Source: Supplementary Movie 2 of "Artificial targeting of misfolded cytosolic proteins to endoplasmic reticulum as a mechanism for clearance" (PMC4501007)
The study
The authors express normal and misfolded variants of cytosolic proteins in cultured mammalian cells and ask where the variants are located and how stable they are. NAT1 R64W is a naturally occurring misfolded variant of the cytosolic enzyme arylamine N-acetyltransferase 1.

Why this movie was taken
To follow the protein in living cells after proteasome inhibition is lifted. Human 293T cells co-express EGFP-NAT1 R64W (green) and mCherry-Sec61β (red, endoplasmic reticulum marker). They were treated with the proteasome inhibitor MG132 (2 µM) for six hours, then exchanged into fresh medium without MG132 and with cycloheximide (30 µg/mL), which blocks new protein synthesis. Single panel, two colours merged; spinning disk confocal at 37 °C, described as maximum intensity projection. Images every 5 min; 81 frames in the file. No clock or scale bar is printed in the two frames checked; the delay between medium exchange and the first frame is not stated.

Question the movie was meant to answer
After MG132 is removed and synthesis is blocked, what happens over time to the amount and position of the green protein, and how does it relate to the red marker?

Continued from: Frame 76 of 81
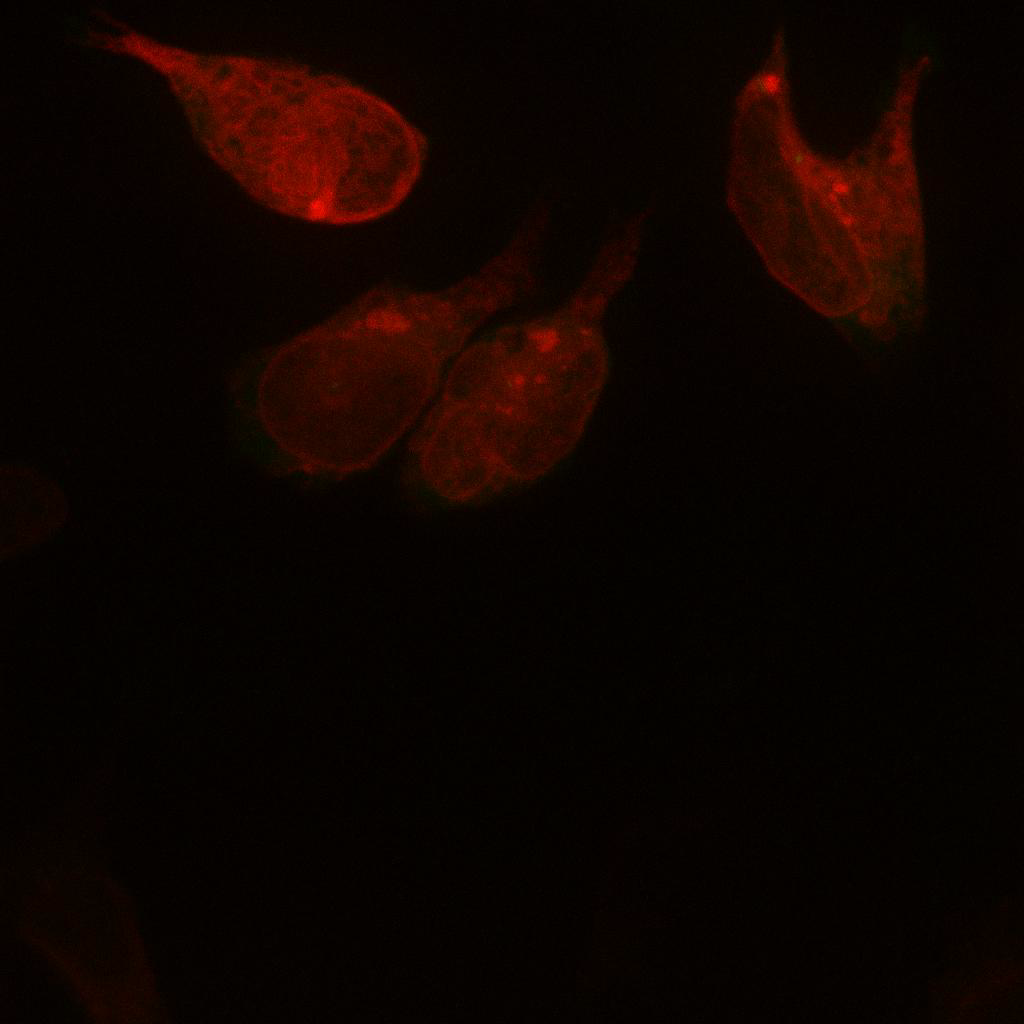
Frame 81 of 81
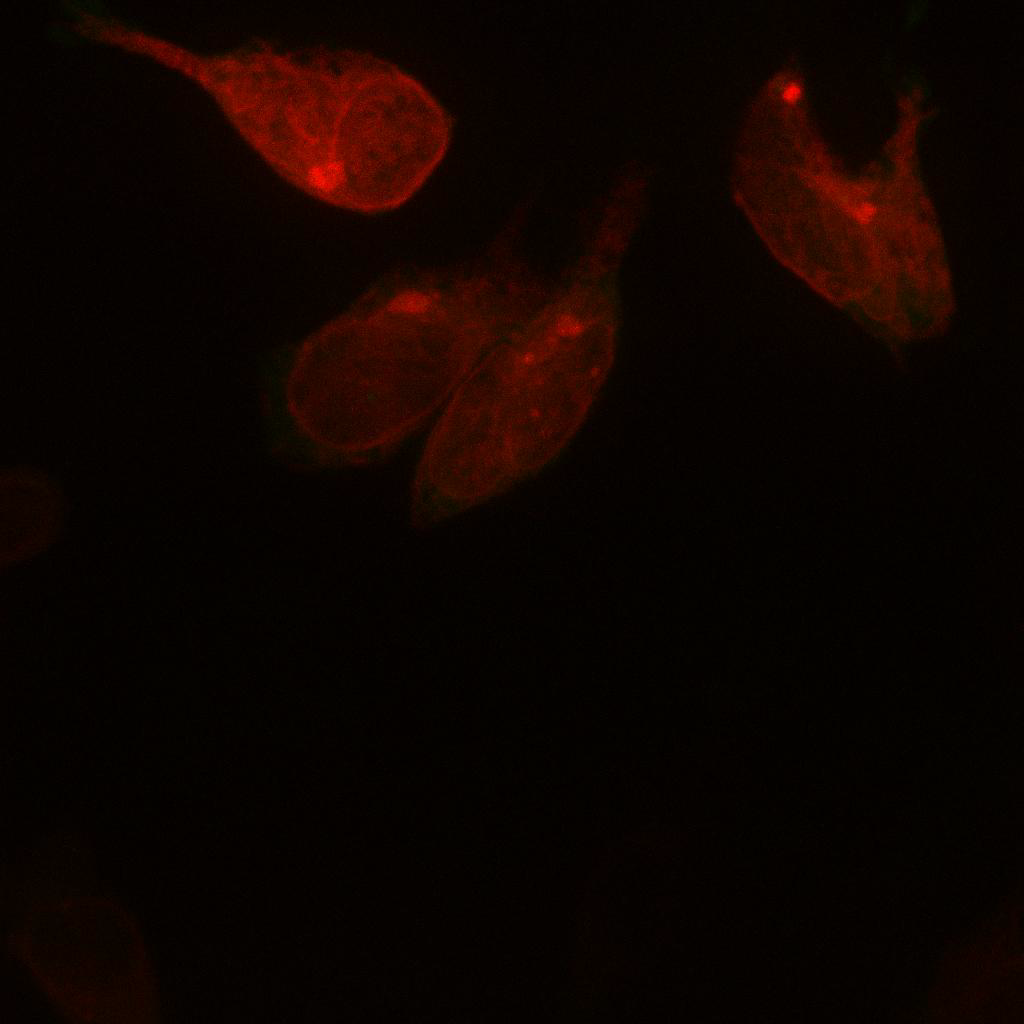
By about 400 minutes the cells have almost no EGFP-NAT1 R64W left in inclusions. Barely detectable specks remain over the upper cell's nucleus and in the isolated cell, at the edge of its Sec61β body and beside its nucleus, with an even fainter one in the lower cell. A dim diffuse signal still fills all four cells but does not brighten, and some of it may be autofluorescence. Over the whole movie both pools fall, the diffuse one by roughly a third to a half in the pair and the isolated cell, which fits degradation after MG132 removal better than dispersal. These images cannot separate proteasomal from autophagic clearance, or fully exclude bleaching.

The Sec61β patches remain in all four cells. In the brightest Sec61β cell, the shrunken body enlarges again within 15 minutes and briefly looks ring-like, supporting reorientation or a depth change over turnover. In the isolated cell, the row of marker puncta draws into one compact body as the process beyond it shortens. Client and ER material thus often adjoined, but had different fates.

The lower cell's lobed nucleus smooths into a long oval as the cell stretches, while the upper cell's process thins and shortens, so these cells stay mechanically active after clearing most of the client.

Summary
After MG132 removal, cells can resume proteasomal breakdown while cycloheximide prevents replacement of misfolded EGFP-NAT1 R64W. At first, the four well-labelled 293T cells hold it in compact juxtanuclear inclusions, several touching mCherry-Sec61β patches, and in a dim diffuse pool. Loss from inclusions starts within the first 40 minutes and never stops: about 79% of the signal remains at 85 minutes, 66% at 130, 49% at 175, 23% at 240, 11% at 295 and 3% at 340, with only specks at 400. It is fastest between about 130 and 240 minutes. Meanwhile inclusions turn around patches, separate, or gather into rings. The diffuse pool falls too, so the protein is not simply dispersing. The Sec61β patches change shape but remain, and the cells keep moving, extending processes and reshaping their nuclei. Degradation is the likeliest explanation. The movie shows neither the degrading machinery nor what holds inclusions beside the ER marker. In HeLa cells, aggresomes of endogenous proteins increase for 15 hours after bortezomib washout and are then cleared by autophagy (PMC12059050); the earlier, faster loss here, in other conditions, need not follow that route.

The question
Largely answered for amount. Inclusion signal falls by more than 99% over the movie, and diffuse signal by roughly a third to a half in the pair and isolated cell. Bleaching or focus can hardly explain this: an EGFP body outside the cells keeps its brightness for the first 110 minutes while inclusions lose nearly a third, although it fades later, and the mCherry signal falls only modestly. In the authors' companion movie without cycloheximide, inclusions persist and the diffuse signal rises over a similar period; continued synthesis could explain both, so it is not a pure bleaching control. For position, inclusions stay mostly juxtanuclear as they shrink, but the diffuse pool may hold as much protein as they do, and at the end nearly all remaining signal is diffuse. Some inclusions keep contact with Sec61β patches and move with them for hours (isolated cell, frames 27–56), while others lie apart, and the patches outlast the client. Projection cannot distinguish ER attachment from overlap, and the clearance route remains unknown.

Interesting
First, Sec61β patches outlast their EGFP partners (frames 27, 56, 81). They could be stable ER membrane, such as the Sec61-containing whorls formed under strong ER stress (PMC8026990), or lysosomes, where mCherry keeps fluorescing while GFP is quenched (PMC6961211). Persistence is clear; identity is uncertain. LAMP1 and a second ER marker, correlative electron microscopy and bafilomycin could test this.

Second, in the lower cell of the pair, EGFP-NAT1 R64W forms rings around dark centres (frames 27, 56). These might be shells on vesicles or around unlabelled aggregates. I am moderately sure of the shape, not the cause. Super-resolution imaging with ubiquitin, p62 and vimentin labels could identify the core.

Third, cells clear at different times more than inclusions do. The isolated cell loses nothing measurable in the first 40 minutes and reaches half at about 230, while the other three together reach half at about 135. Within the isolated cell, the patch-paired and central inclusions decline nearly in parallel, so patch contact gives no clear advantage. A larger load or later recovery of proteasomes might delay that cell; with four cells, confidence is low. Tracking many cells in volume with a proteasome activity reporter, and separate proteasome and autophagy inhibition, would test it.

